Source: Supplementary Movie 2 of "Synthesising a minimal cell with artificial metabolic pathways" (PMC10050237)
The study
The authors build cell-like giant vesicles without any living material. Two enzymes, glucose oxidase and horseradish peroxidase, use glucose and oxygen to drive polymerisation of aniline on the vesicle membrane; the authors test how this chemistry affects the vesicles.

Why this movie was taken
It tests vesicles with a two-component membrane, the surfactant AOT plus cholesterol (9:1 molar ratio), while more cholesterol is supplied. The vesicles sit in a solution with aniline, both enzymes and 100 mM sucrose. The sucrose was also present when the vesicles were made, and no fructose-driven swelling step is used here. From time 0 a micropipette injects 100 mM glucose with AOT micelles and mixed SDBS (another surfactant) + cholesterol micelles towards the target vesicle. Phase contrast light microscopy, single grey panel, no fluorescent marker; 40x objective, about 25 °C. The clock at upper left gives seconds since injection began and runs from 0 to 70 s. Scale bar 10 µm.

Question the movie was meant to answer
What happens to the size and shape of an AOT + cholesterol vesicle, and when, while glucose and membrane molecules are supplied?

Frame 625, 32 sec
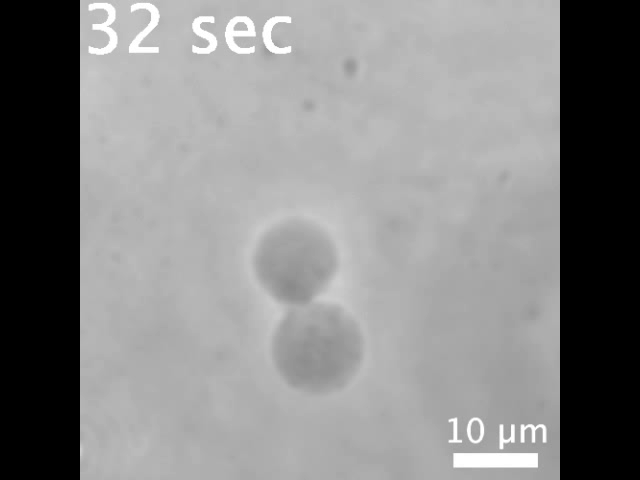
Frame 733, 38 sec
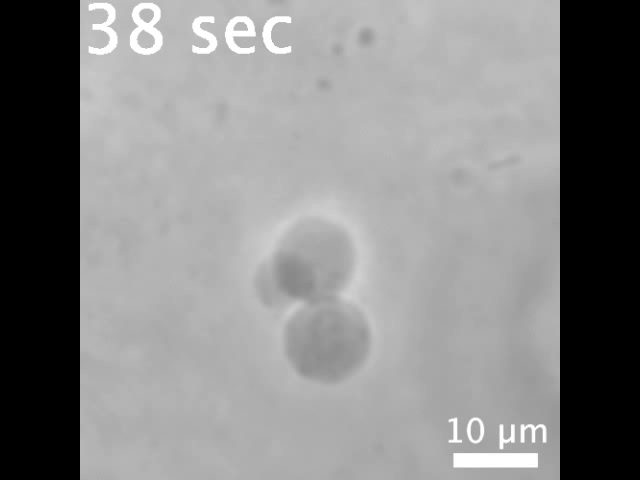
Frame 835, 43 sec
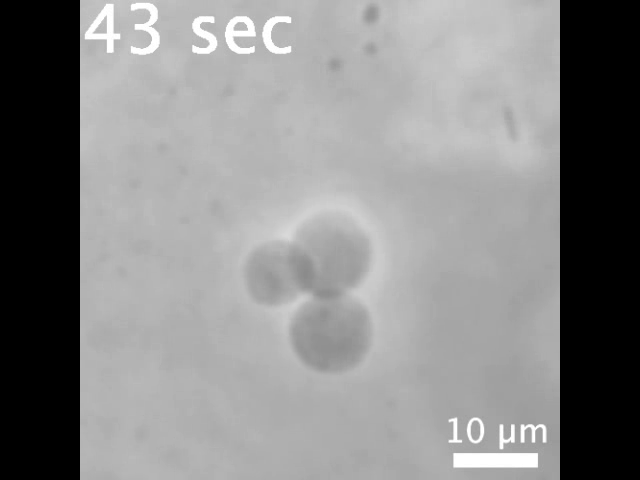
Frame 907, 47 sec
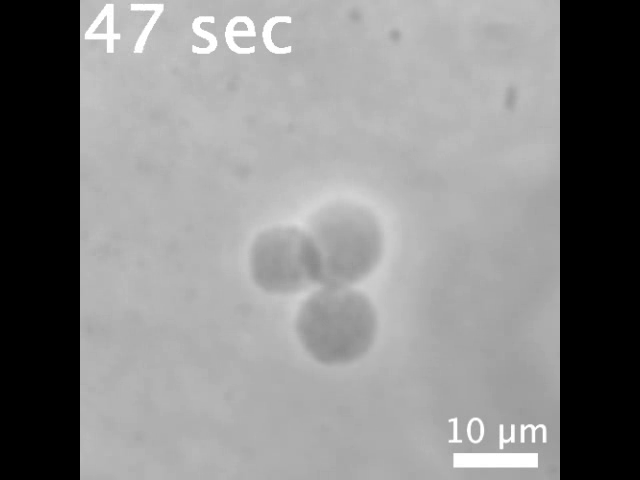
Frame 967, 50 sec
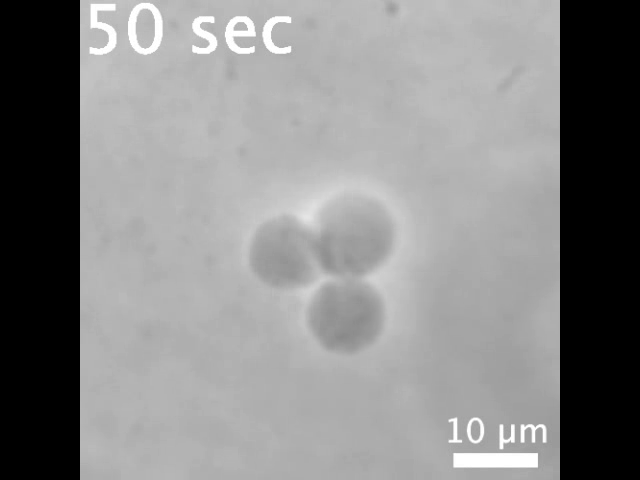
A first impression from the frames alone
The vesicle puts out lobes of decreasing size at nearly constant volume, from micrometres-wide lobes to tiny buds. Seen: two nearly equal spheres at 32 s, a third lobe in view by 38 s, three similar spheres by about 47-55 s, then buds of roughly 2-4 µm and still smaller bumps by 68-70 s. In the notes, total volume of the large lobes stays roughly constant. Established geometry: at fixed volume, N equal spheres hold the most area N spheres can, so extra membrane needs a new lobe. Inference: membrane area grew in excess of volume, and the vesicle switched lobe number each time the existing spheres were full. The final jump to far smaller buds, rather than a fourth similar lobe, is not explained by that rule. It suggests a rise in outward preferred curvature, softening by SDBS, or loss of the wide connections that let membrane redistribute. A scheduled series of budding scales would be a simple physical route to multiple daughters.

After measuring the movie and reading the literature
Fed vesicle makes big lobes, then tiny buds
In one movie, an artificial membrane bag fed with membrane molecules rearranged a nearly constant volume into two and then three similar spheres before sprouting much smaller buds, a sequence the authors already report and explain.

Tests that would establish the reader's mechanism cannot be run: there is no 3D volume dye, no curvature measurement and no SDBS-free movie with cholesterol. The count against a general schedule comes next: only 2 of 5 other movies clearly show large lobes and then small vesicles, and in Movie 6 one of three target vesicles sheds tiny particles before making a large lobe. Claims here concern one vesicle.

In that vesicle the observation holds. A 12.9 µm sphere carries a 6.7 µm lobe at 5 s; the lobe reaches 9.6 µm by 25 s as the mother shrinks. The lower sphere then falls from 11.2 to 8.7 µm while a third lobe reaches 9.05 µm at 55 s. Buds of about 3 µm and finer bumps follow from about 59 s. Summed visible volume stays near 1200 µm³, within about 5%, except while the third lobe is hidden. That lobe is first hinted at by a dark patch beside the neck at about 31 s.

The interpretation is partly supported. Area outgrows volume. At both onsets, the third lobe and the beads, the spheres hold 99.5-99.8% of the most area that number of equal spheres could hold. But any two spheres with diameter ratio above 0.8 score over 98.8%, and measurement error nearly spans the remaining gap. The lower sphere still had roughly 1.4-1.6 times the upper one's volume. After 25 s the upper sphere gained 1-6% in area, the lower lineage about 24%. This suits the authors' family tree, in which the lower daughter alone divides, better than one connected vesicle filling all its lobes.

The paper already reports the result. Figure 4a labels these lobes and buds, Figure 4c plots rising area at nearly constant volume, and the text explains the switch to asymmetric division by rising spontaneous curvature. Supplementary Figure 6a plots sizes by generation. Figure 5 shows the inflation version. The nearest earlier result, near-equal daughters then many smaller vesicles, is cited by the paper from its predecessor. Multisphere geometry and curvature-driven division are known. What remains is an equal-sphere comparison too insensitive to prove a rule.

A lobe already overlaps the mother at clock zero and moves into view without growing. Early area growth is therefore uncertain, 5-17% from 5 to 26 s depending on whether the neck was open. The first bead lies between two large spheres, so a beaded neck remnant remains possible.

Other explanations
1. Lobe switching when existing spheres are full (the reader's rule). For: near-limit values at 2 of 2 onsets in one vesicle (lobe 3, then beads). Against: fullness exceeds 0.988 for any two spheres with diameter ratio above 0.8, and the 95% ranges almost reach 1, so the test hardly discriminates; U stopped growing by about 26 s with L still larger; Movie 6. About 20% as the causal rule.
2. Lobes existed before feeding and were hidden. For: lobe 1 is present at clock 0; T was partly hidden from about 31 to 37 s. Against, for T: L loses about half its volume from 26 to 55 s while T grows 6.7 to 9.05 µm. Lobe 1 present at clock 0, about 85% (before feeding itself cannot be seen); T pre-existing, about 10%.
3. Independent divisions: after the first split L alone makes T and U stands by (the paper's family tree). For: from 25 to 55 s L's lineage keeps volume (x0.98) and gains area x1.24. Against: U's low uptake needs uneven supply or membrane passing through a remaining connection. About 70%.
4. Beaded remnant of the T-L neck makes the first bead. For: it sits between T and L. Against: bumps also elsewhere on T; the paper assigns 4a and 4b to 3b. About 30% for that bead.
5. SDBS softening. No SDBS-free movie with cholesterol; untestable, about 20% as contributor.

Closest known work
PMC10050237 (source, opened): same vesicle, sequence, volume result and curvature explanation. Left as new: only the explicit comparison with the equal-sphere limit, which discriminates poorly.
PMC9224789 (opened, passages): review describing Kurisu et al. 2019, AOT/PANI-ES with cholesterol growing and dividing. According to the source paper that system gave near-equal daughters and then multiple smaller vesicles, the nearest earlier result; the 2019 paper itself was not found and not opened.
PMC10784401 (opened, passages): multisphere theory and GUV images with equal or large-plus-small spheres; equal spheres give the smallest rescaled volume for their number. No feeding.
PMC7021675 (opened, passages): curvature-driven symmetric and asymmetric GUV division, with bound proteins rather than fed membrane.
PMC6336860 (opened, passages): giant-vesicle budding with rising area and statistically unchanged volume; different chemistry, slower.
PMC12113545 (abstract only): vesicle growth and division model.

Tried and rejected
Views at gain 1.5 saturated; not used for sizes. First fitting script failed on file saving, rerun in a check. Reader's refuter 'new lobes start well below the equal-sphere limit': not met, but insensitive. Refuter 'all lobes pre-existed': lobe 1 only.
A claim that Fig. 4c overstates early growth was weakened: at 5 s the area is 586 µm² (1.07 of a sphere) if the lobes overlap through an open neck at the projected distance, or about 655 (1.17) if they touch. So growth to 686 at 26 s may be 5-17%; the baseline the authors used is unknown.
Late total area 833-862 µm² at 67-70 s (1.52-1.58 of a 547 µm² sphere) and 758 in the poor frame-1315 fit, below the paper's 1.68; small bumps unresolved, so no discrepancy is claimed. Visible area rises 686 to 764 µm² between 30 and 38 s, faster than before or after, but T is hidden then; not interpreted. Neck fission cannot be judged in phase contrast.

